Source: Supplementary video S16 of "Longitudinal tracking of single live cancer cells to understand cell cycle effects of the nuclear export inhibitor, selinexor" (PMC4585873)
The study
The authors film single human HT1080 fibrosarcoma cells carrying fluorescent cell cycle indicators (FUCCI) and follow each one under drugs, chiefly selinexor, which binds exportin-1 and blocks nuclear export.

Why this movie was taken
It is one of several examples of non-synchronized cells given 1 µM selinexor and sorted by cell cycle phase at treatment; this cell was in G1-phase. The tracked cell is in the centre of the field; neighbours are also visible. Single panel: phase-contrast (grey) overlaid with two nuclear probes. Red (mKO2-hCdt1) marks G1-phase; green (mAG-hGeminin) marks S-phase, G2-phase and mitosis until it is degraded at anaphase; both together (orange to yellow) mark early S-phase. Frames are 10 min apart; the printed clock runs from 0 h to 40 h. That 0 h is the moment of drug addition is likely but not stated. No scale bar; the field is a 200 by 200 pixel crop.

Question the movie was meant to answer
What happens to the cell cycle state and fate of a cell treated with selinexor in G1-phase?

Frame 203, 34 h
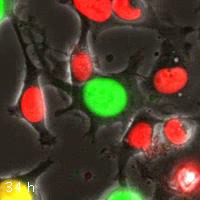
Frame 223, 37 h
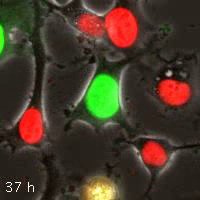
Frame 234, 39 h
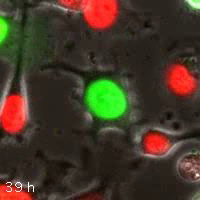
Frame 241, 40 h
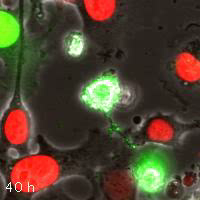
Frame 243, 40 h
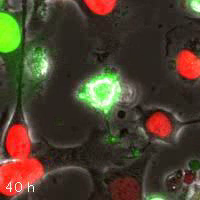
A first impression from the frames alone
Possible geminin loss without division, ending in a large hCdt1-only nucleus. Seen: the cell is strongly double-positive at 33 to 34 h and shifts toward hCdt1 by about 36 h. A very large oval nucleus with hCdt1 alone occupies the same region at 39 to 40 h. No rounding or daughter pair is seen in between. Established: geminin normally falls through APC/C at anaphase, or when APC/C-Cdh1 is re-activated. Inference: if this is one cell, it may have left S/G2 without dividing and become a large G1-like polyploid. The huge paired nuclei at 0 h show that large hCdt1-rich nuclei exist in this culture, though they predate any long drug effect. Identity is uncertain because the region is empty at about 37 h.

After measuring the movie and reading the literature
Drug-treated cell loses S-phase marker without visible division
In a culture given the nuclear export blocker selinexor, one cell at the edge of the field slowly lost most of its S/G2 marker with no visible division, a reset already known from other drugs; whether it became the giant red nucleus seen later is likely but unproven.

DNA content, the uncropped field and unclipped intensities were not available, so ploidy, mechanism and the final identity of this cell are untested.

In healthy cells the geminin reporter vanishes within about an hour, at division. The question was whether a selinexor-treated neighbour lost it without dividing, and whether it then became the giant red nucleus seen at the end.

The first part holds, for one nucleus. It is in view, cut by the crop edge, in every frame from 201 to 221, and again as a sliver at 226. It stays flat. Its green/red ratio falls from 0.98 at frame 206 to 0.48 at 221 and 0.31 at 226. Red is clipped throughout, so this is geminin loss, not a measured hCdt1 rise. The central green cell stays bright, which argues against bleaching or display scaling.

The kinetics argue against mitosis. In the inactive-drug control, green disappears with rounding within about an hour. In the authors' PD0332991 movie a nucleus reverts without dividing, from 0.91 to 0.46 in 16 frames. The selinexor neighbour took 15 frames for the same change.

The second part is only somewhat more likely than not (0.6). For it: the sliver at 226 was already orange-red, and the giant nucleus appears at nearly the same neighbour-relative position. It is about 2.8 times the median ordinary red nucleus. Against it: a one-hour gap; wider chords than any seen at 201-221; movement of 56 px within 1.5 h once in view, whereas the yellow nucleus had barely moved; and a changed spacing to a dim red neighbour.

The starting phase is uncertain. It was yellow when first clearly seen, so fall-back from prolonged early S is possible. A green-yellow nucleus stood nearby at 28-29 h, but the link is broken.

Repeats are weak. None of 3 other selinexor movies shows the complete event; one S17 neighbour loses half its green while its red doubles, then leaves view. A left-edge S16 cell gains red without losing green. None of the four centred selinexor cells reverts.

The paper reports this reversion for PD0332991 but, in the text and figures I read, not for selinexor. Etoposide produces large tetraploid red Fucci nuclei without M phase, and p53 stabilisation gives geminin loss over more than 4 h. Since selinexor is said to trap p53 and p21 in the nucleus, such a route is plausible but untested. This is a new drug context for a known behaviour, resting on one edge-cut cell.

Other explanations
1. Prolonged early-S (yellow) cell that falls back to G1, with no G2 exit. For: it is double-positive when first clearly seen, and selinexor cells can stay yellow for over 20 h (Fig. 4d). Against: a green-yellow nucleus stood at a similar neighbour-relative position at 28-29 h (frames 168-176), though nothing is seen there from 177 to 200; large final nucleus, if it is the same cell. About 0.4.
2. The giant red nucleus is an immigrant. For: the 1 h gap, the wider chord, its motility once in view, the changed spacing to the dim red neighbour. Against: matching neighbour-relative position at 233-234 and an already orange-red sliver at 226. About 0.4. It would not remove the geminin loss seen before 222.
3. Mitosis in a gap. Against: more than half the green was lost before 222 with no rounding, and no daughter pair follows. About 0.05 for the measured loss.
4. Falling synthesis or dilution in a sick cell rather than targeted degradation. Not tested; red clipping hides much. About 0.15.
5. Display scaling, bleaching or focus. Against: the central green cell stays at G about 250 over the same frames. Below 0.03.
6. Normal G1-to-S entry. Excluded by the order yellow, orange, red.

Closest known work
Nearest, PMC4585873 (source, opened): same cell line and reporter, same green-yellow-orange-red reversion at a near-identical rate, under PD0332991. What is left as new is the drug context only, in one edge-cut cell.
PMC3277280 (opened at passages): Fucci2 NMuMG cells under etoposide go yellowish-green to red with no M-phase features and become large tetraploid red nuclei; a Cdk4 inhibitor gives G1 arrest or endoreplication. It measures DNA content, which this movie cannot.
PMC12316910 (opened at passages): in RPE1 FUCCI cells, DNA damage or Nutlin-3A collapses G2 to a G1-like state (tetraploid after persistent damage) through p53/p21; geminin loss takes over 4 h, against 30 min in mitosis. Same slow kinetics, different trigger.
Abstract only: PMC5418196, PMC12871375, PMC7619399 (p21/p53-driven G2 exit or mitotic bypass).
Searches for selinexor or leptomycin B with reversion or polyploidy gave no matching titles or abstracts; only open titles and abstracts were covered.

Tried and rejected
Registering successive frames by image correlation: correlations of only 0.4-0.7, so positions were taken relative to a red neighbour, which itself may move. Tracing the nucleus back before 201: green-yellow nucleus at 168-176 in a similar position, but nothing seen from 177 to 200, so no link is claimed. Matching size by chord width: came out against identity unless the nucleus turned or grew. The bright yellow-green S17 cell (frames 174-200) overlaps dying debris and has no clear trend; not counted. The yellow-green S18 neighbour grows greener, ordinary S-phase entry. The huge paired nuclei at 0 h leave the crop early and say nothing about this cell.

